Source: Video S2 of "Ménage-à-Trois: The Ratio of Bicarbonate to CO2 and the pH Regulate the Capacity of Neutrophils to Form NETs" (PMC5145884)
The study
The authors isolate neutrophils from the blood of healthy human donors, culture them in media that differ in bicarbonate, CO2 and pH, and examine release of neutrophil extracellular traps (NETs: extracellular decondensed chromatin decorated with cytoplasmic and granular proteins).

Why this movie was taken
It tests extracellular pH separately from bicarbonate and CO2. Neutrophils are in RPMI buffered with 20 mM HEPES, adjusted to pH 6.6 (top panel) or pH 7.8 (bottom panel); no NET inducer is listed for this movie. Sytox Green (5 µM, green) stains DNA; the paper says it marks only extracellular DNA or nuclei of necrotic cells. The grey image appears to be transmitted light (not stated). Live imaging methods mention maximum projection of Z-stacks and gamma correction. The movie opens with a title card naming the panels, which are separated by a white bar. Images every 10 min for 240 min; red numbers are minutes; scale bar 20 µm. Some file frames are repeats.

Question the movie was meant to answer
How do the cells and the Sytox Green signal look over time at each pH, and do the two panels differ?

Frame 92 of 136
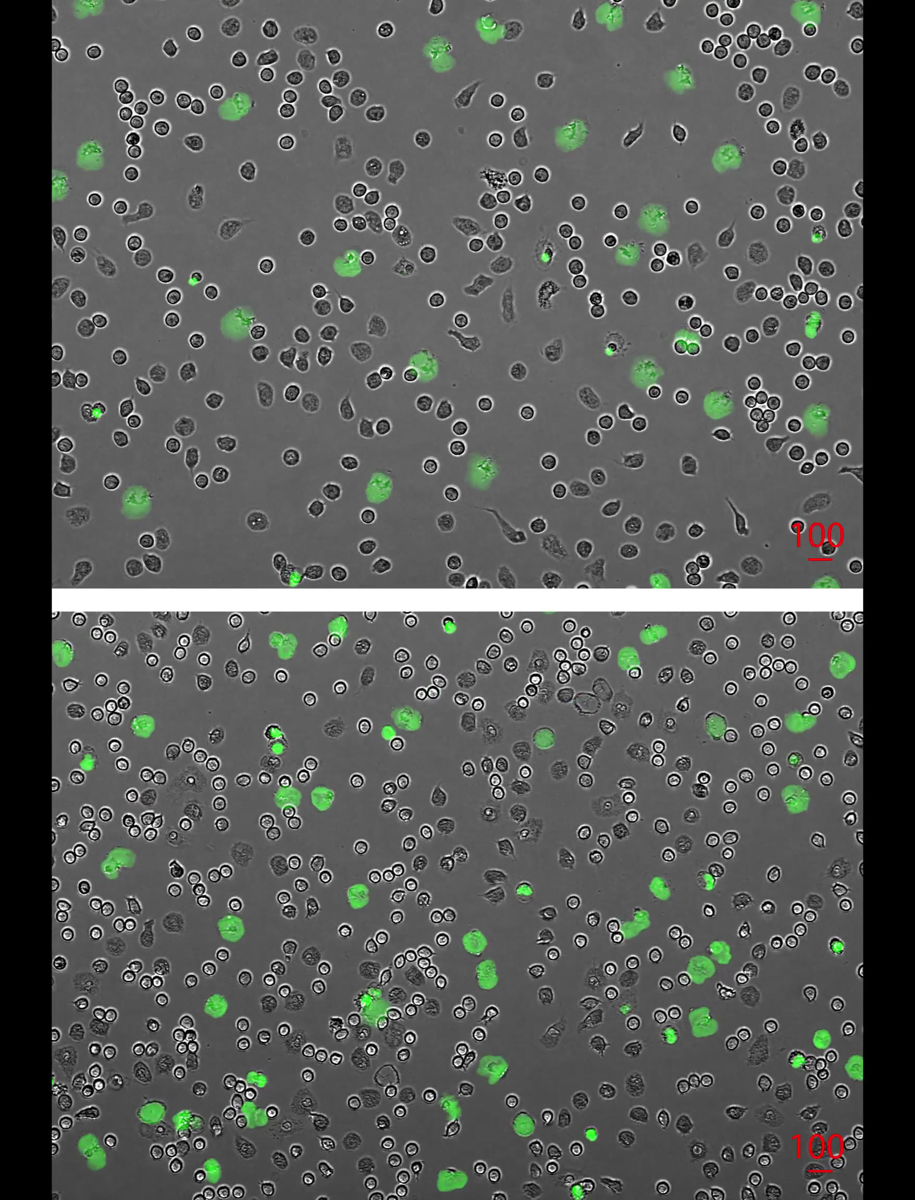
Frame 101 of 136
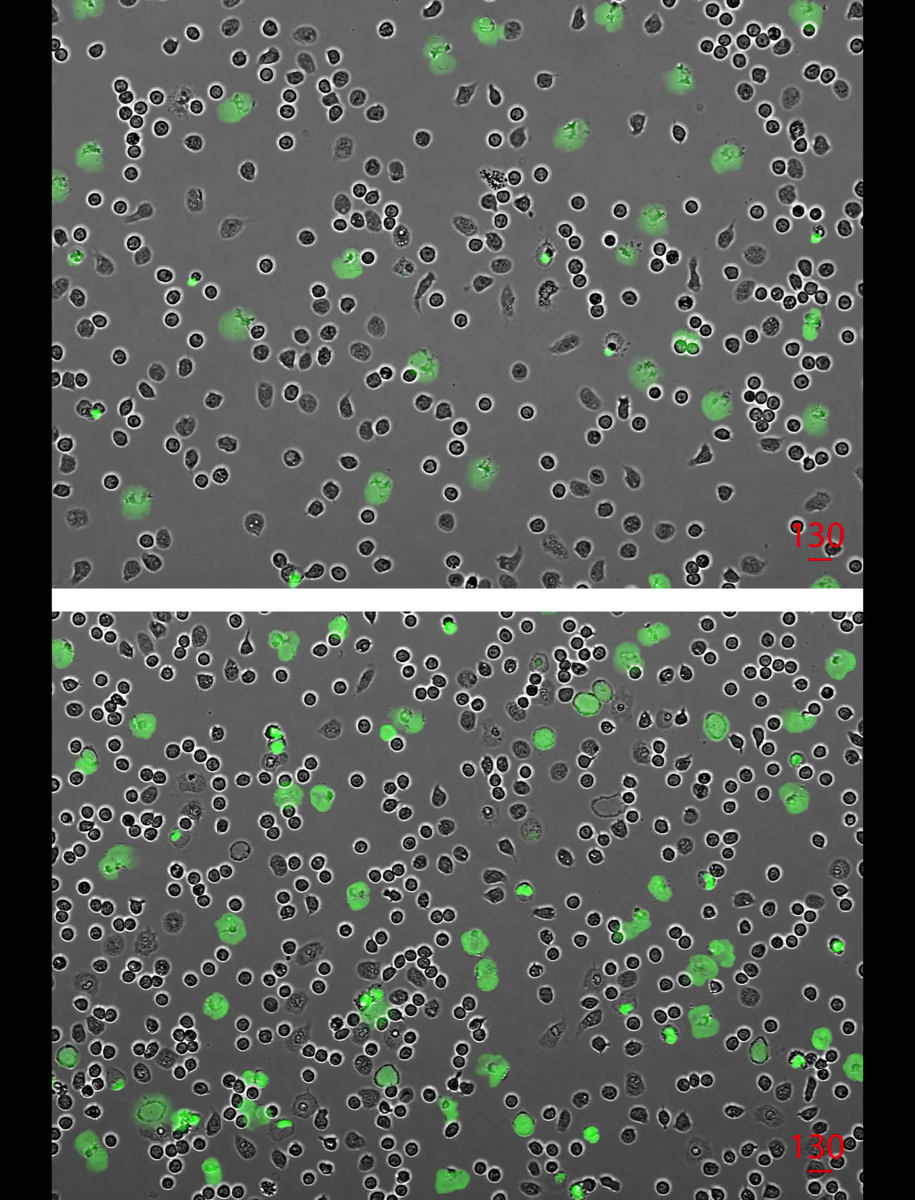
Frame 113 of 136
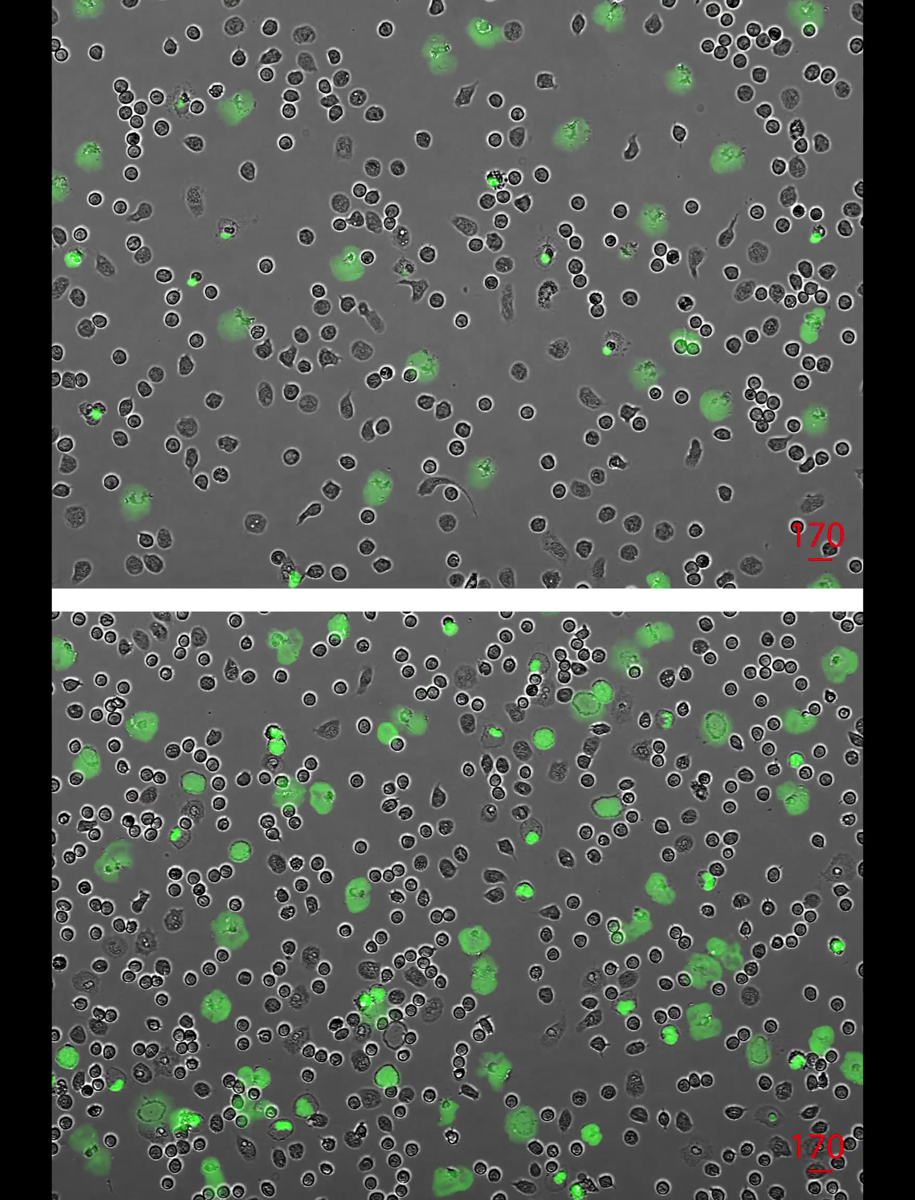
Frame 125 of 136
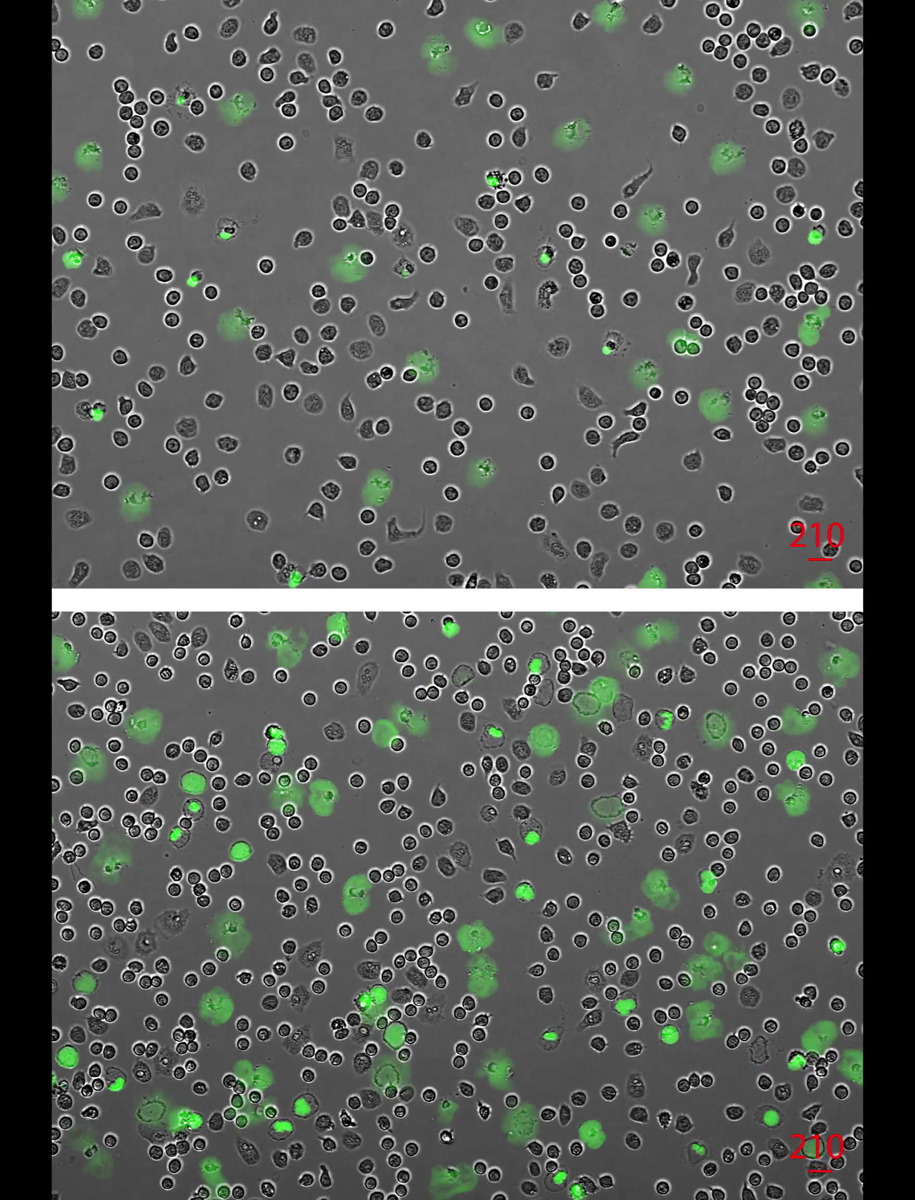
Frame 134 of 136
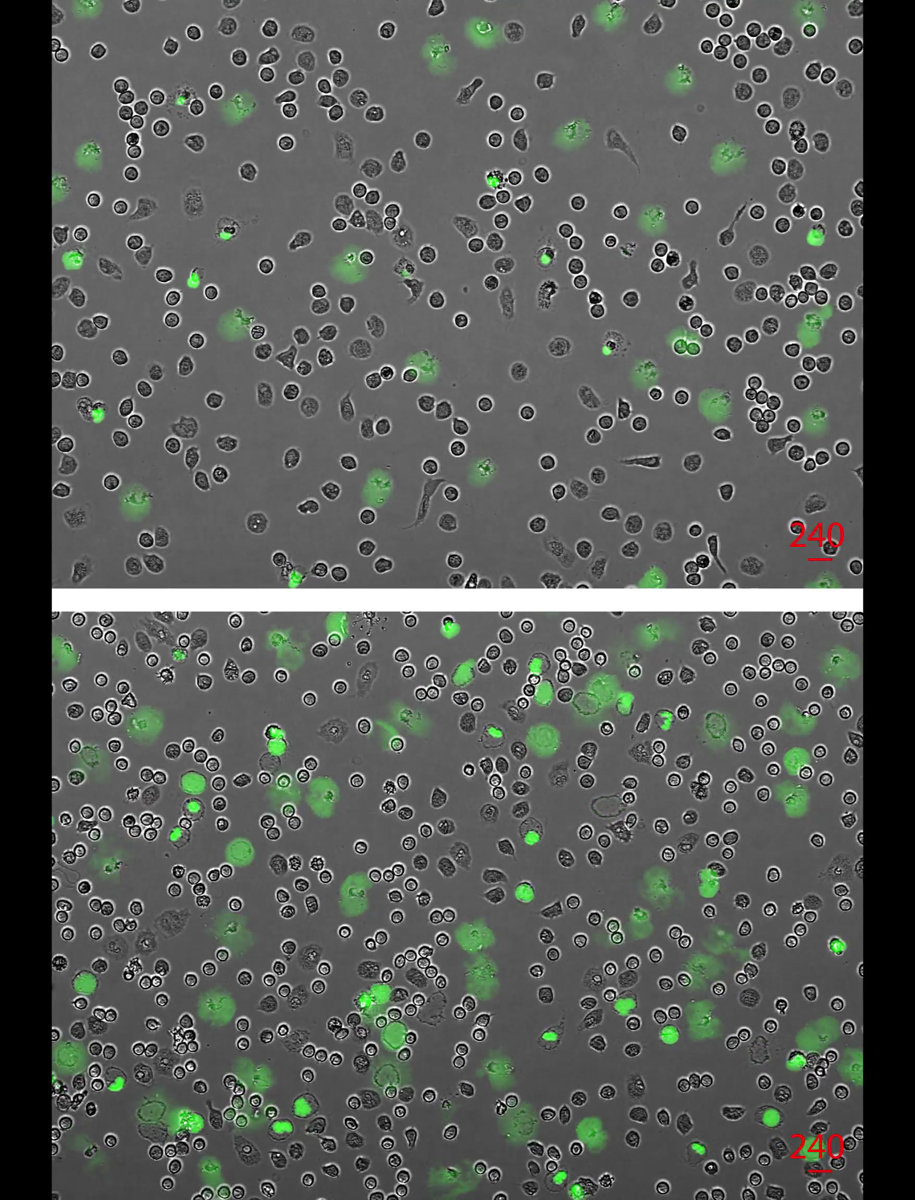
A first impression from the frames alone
One neutrophil shows separable barrier failures: loss of texture, slow Sytox filling, then sudden loss of DNA from a surviving outline. Seen: the oval cell is smooth and dye-free by about 120-130 min, faintly and evenly filled at 150, bright at 170-180, then loses most of its Sytox by 200 and is an almost empty outline at 240. Labelled neighbours stay bright, so uniform bleaching or a dye change does not explain it. Known: Sytox is small and decondensed chromatin is very large. Inference: the plasma membrane probably first admits small molecules while still caging the chromatin, and a larger hole or DNA cutting frees it tens of minutes later. Sytox entry and NET release would then be different events, and counting Sytox-positive area would miss cells that have already emptied.

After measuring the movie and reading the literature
Some dying neutrophils leak dye, then burst later
In alkaline medium a minority of dying neutrophils (7 of 42 newly stained ones) slowly fill with a DNA dye inside an intact-looking outline, then 40-100 minutes later spill DNA past that outline within one 10-minute frame, and 2 of the 42 end as shells with no visible dye.

The tests that would prove the mechanism cannot be run on this movie: there is no membrane marker, size probe, permeant DNA dye, NET protein stain or DNase control. What can be tested is whether dye entry and DNA release are separate in time. In a minority of cells they are.

The oval cell loses its texture and stands as a smooth, dye-free outline from 120 min. Dye fills it from 150 to 180 min. At 190 the centre dims, green appears beyond the outline and the green area rises from 623 to 892 pixels. The signal then decays over 40-50 min while the outline persists. The first reader missed the halo. The comparison cell, said to be simply filled, makes the same step at 190 but keeps its DNA as a cloud.

A fixed test for this step is passed by 7 of 42 newly labelled objects at pH 7.8, all confirmed by eye, and by none when time is reversed. In each step frame the stepping cell falls to 0.51-0.73 of its brightness while other lit cells stay at 0.98-1.02, so bleaching, exposure or focus of the whole field do not explain it. Two of the 42 empty completely.

Several results limit the claim. Thirty-five of 42 do not step, and 23 of these spread gradually. None of 8 step at pH 6.6, but that is not a significant difference. In Video 3 only 3 of 137 pass and none survives a stricter isolation filter, although by eye one cell repeats the whole sequence and another becomes an empty outline. In Video 4, 20 of 162 pass but only 6 are isolated. Those 6 have shorter lags, 20-40 min against 40-100 min, in media that differ in more than one way. Video 1 shows dye entry followed by slow expansion without a clear step.

That a small opening in the plasma membrane comes before a tear is inference. The cage might be the nuclear envelope or cortex, some cells may be necrotic, and an empty shell means only below a display floor clipped to zero.

The paper does not report this: the text read and Figs 3, 4 and 5 give bulk fluorescence, fixed stains and ion measurements. The general order is in print; Trapalyzer states gradual permeability and then rupture, and Neubert timed chromatin filling and rupture. Thiam 2020 could not be opened. What is left is a lag measured without an inducer and two emptied outlines: a new case of a known kind.

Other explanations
1) Bleaching, exposure or dye change: rejected for the step; other lit cells hold at 0.98-1.02 in the same frames. Under 3%.
2) Focus: bright-field focus varies between frames, but only the stepping cell changes, at different times; about 5%.
3) DNA still inside but below the display floor: the background is exactly 0, so faint residual DNA in the 2 emptied outlines cannot be excluded. It does not explain the halo; about 5% as a full account.
4) Ordinary necrosis: the movie has no elastase or citrullinated-histone stain; about 25% per cell. It would still be two-stage.
5) A nuclear-envelope or cortex cage instead of the plasma membrane: not testable; about 30%.
6) DNA cutting: untestable; emptying half-lives are 6 and 12 min in the two cells, against 47-113 min in three stepping cells that keep a cloud.
7) Uptake by the neighbour arriving at about 210 min: loss began at 190 and the neighbour is not green; about 2%.

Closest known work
Nearest opened: PMC10285529 (Trapalyzer 2023). It states that the plasma membrane gradually becomes permeable to impermeant dyes and finally ruptures, and counts dye-positive permeabilized cells apart from NETs. Same sequence. In the passages read it uses snapshots, not per-cell lags, and mentions no emptied outlines.
PMC6138659 (Neubert 2018, passages opened): per-cell chromatin fills the cell at about 82 min and the membrane ruptures at about 116 min after PMA. Same plateau and release; no impermeant-dye timing in the passages read.
PMC13558649 (passages opened): NINJ1 as the final rupture step and gasdermin D earlier. Mechanism only.
PMC7502743 (opened): Thiam and colleagues say NET events follow a fixed order; no dye-entry detail.
Not in the open collection: PMC7132277 and review PMC8499668. From memory the first reports graded dextran entry before rupture; a lead, not a test, and it could remove most remaining novelty.
PMC13105093, PMC13419584: seen in search only, anuclear neutrophils described as vital or motile.
Left as new: only the measured lag without an added inducer and the 2 of 42 emptied outlines.

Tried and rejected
First mask was 16 px off the oval cell; redone at the right centre. A shared 190-min event was suspected because two cells stepped together; rejected, the others step at 110, 140, 170, 180 and 240. A pH effect on the step: not supported (0 of 8 against 7 of 42, p=0.58). Counting every centre that ends dark as an emptied shell: rejected, many in Video 3 (14 of 137) are ragged remnants or gradual dispersal; only 3 eye-checked outlines are claimed, two here and one in Video 3. Video 4's 20 steps were cut to 6 by an isolation filter; Video 3's 3 were cut to 0, so its repeat rests on inspection by eye. Video 6 counts discarded. A one-frame green object at (580,720), 80 min, set aside as possibly passing.

